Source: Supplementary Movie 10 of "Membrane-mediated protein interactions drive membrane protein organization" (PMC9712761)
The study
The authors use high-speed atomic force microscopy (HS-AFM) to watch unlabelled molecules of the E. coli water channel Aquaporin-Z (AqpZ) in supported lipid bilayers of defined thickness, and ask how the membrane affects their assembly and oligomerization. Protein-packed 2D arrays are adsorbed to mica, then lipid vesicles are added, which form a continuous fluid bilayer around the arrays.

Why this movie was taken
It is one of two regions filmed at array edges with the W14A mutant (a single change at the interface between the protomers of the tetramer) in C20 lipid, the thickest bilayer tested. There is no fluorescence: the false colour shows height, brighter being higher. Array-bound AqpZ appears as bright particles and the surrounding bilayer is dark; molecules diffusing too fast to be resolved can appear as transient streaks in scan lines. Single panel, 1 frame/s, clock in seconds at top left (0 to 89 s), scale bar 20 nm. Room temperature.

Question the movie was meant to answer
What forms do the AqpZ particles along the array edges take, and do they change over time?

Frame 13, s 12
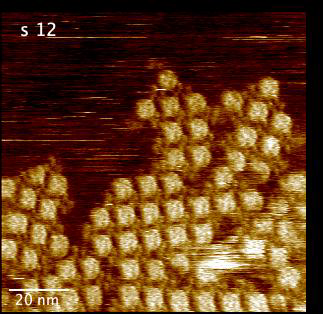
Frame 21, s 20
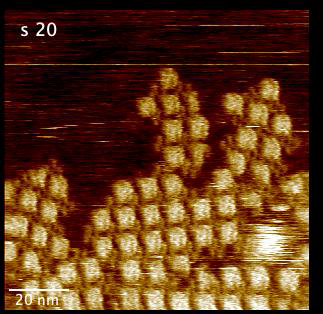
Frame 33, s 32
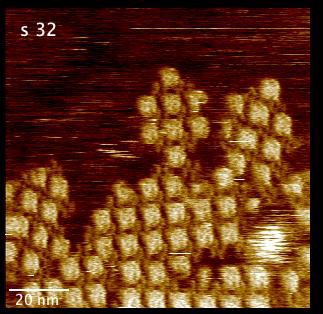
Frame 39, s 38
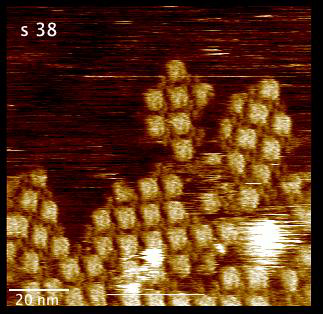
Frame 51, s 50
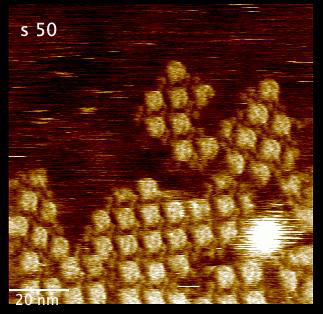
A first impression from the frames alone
A small AqpZ raft turns about 30 degrees as a unit, drops one particle and returns near its old orientation. Seen: the particles keep their mutual packing while turned at 33-35 s, one flank particle is missing by 35 s, and the raft is back near its old angle by 36 s, displaced by about 3 nm. Fixed neighbours rule out stage drift. Inference: contacts inside the raft outlast its link to the array. The return suggests a preferred orientation set by a hidden hinge, a lattice-register attraction across lipid, or the support.

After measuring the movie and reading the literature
Small protein raft swings 30 degrees, then back
A patch of about eight water-channel particles that had nearly broken off a larger array jumped about 30 degrees as one rigid piece, lost a particle, and about two seconds later jumped back to its old angle about 3 nm away; one patch in another movie makes a similar jump, and why these angles are favoured is not known.

AqpZ packs as a square crystal. Here a finger of bright particles juts from the main array, and its neck thins from two columns to one by frame 31. At clock 33 s about eight bright particles turn 30 degrees anticlockwise as one piece.

That is seen, once. Fits give 0 deg in frame 33, 29.0 in 35, 30.8 in 36 and 0.6 in 37. Lattice angles measured separately read 5.7, 36.2 and 5.7 deg for the raft while the main array stays at 5.7 and both arms near -24. One flank particle is lost by frame 36. The others return to the old angle about 3 nm from the old place, so this is neither drift nor a swing about one fixed point. The raft then keeps its angle for 53 s.

The cause is untested. No force series, rotated scan or mica axis is available. The first reader's "contacts inside outlast the link" is supported; the hinge, lattice and support ideas remain open.

Other movies give one close parallel. In Movie 4, in another lipid, an island surrounded by membrane turns by a fitted 30-32 deg between two decoded frames, with 8 of 11 points matched, from about the angle of one large array to that of the other. A second cluster there turns only 15-20 deg and later about 15 back. So 3 of 5 jumps, in 2 of 3 clusters, are near 30 degrees. Movie 9 gave none, and the other movies were only sampled.

Static arrays hint at why. A square lattice on hexagonal mica has equivalent angles every 30 deg, and 13 of 14 clear regions in four movies fall near such a grid. But the idea came after the data, many regions share one angle, the largest Movie 3 domain is about 12 deg off, some weak regions do not fit, and most movies share an unexplained common phase. I put mica register at about 40%. A tip push (25%) is a serious rival: the jump happened while the raft was scanned, in the noisiest raft frame. Hidden lower AqpZ and neighbour register remain possible.

The passages read and the figures opened (Figs 2 and 4, Supplementary Fig. 12) do not report it; Fig. 4b skips the turned state. The nearest opened paper, PMC12412613, shows molecules turning within clusters, not a raft turning whole. I class this as a new case of a known kind.

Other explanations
Probabilities for the main cause of the poses/jump; the trigger can be separate. -- Tip push or unsticking: about 25% as main cause, likely enough as a trigger. For: the jump occurs during the scan of the raft; raft/arm line noise is highest in frame 34 (1.10; other frames 25-44 0.75-1.02). Against: centre shifts are mainly along the slow axis and the raft then keeps its angle for 53 s of scanning. Untested: force, scan angle. -- Lower, oppositely facing AqpZ acting as tether or hinge: about 20%. For: neighbours alternate faces in the crystal; dim material borders the raft; a bright particle later lies between raft and arm (frame 40 to about 83). Against: the two fitted pivots differ ((183,118), (199,128) px) and the net shift is 3 nm, so no one fixed hinge; the Movie 4 island has visible gaps. -- Register with a neighbouring array or grain-boundary coincidence (28.1 deg for a square lattice): about 15%. For: before and after, the raft matches the main array; the Movie 4 island takes its neighbour's angle. Against: in Movie 10 the turned pose matches no visible array. -- Free rotational diffusion: disfavoured (fixed angle for tens of seconds; inference). -- Drift or splice: excluded by fixed neighbours and the mixed frame 34.

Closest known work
Nearest opened: PMC12412613 (keyword passages), HS-AFM of FocA/GlpF clusters in supported bilayers: molecules rotate relative to each other inside clusters depending on lipid. Same: membrane-protein clusters and method. Different, and what is left as new: a whole crystalline raft turning rigidly, with a return, and a second island doing a similar turn. PMC9712761 (source, opened): same arrays, single-molecule and oligomer events only. Abstracts only: PMC4411305 (graphene islands rotate into preferred orientation on Ir(111)); PMC9268156 (DNA origami lattice rearrangement on bilayers); PMC11368405 (AQP0 square arrays). The mica-epitaxy search gave no protein-in-membrane match.

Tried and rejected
Drift/splice; one fixed hinge; return to the same lattice site (net shift about a third of the spacing). Detector: in the main movie four hits, all on this raft at frames 32-38; Movie 9 no hits. Run on Movie 4 it reached frame 369, gave one hit at an unrelated edge position (frame 153, 18 deg) and MISSED the visible island jump at frames 57-59, so its Movie 4 negative does not count. A direct fit of that island recovers 30-32 deg, but only 8 of 11 points (some dim or noise) match at 0.75-0.77 of the starting score, and the middle frame was not decoded. The larger cluster: 19.5 deg with 12 of 18 matched, later -14.8 deg with 10 of 19, so its rigidity is weak. First Movie 4 island angles scattered 30-38 deg with low coherence. Neighbour-based Movie 10 angles (3.9, -21.5, 38.3 deg; one patch 0.2) and Movie 3 residuals to -11 deg fit a grid less well than a check.

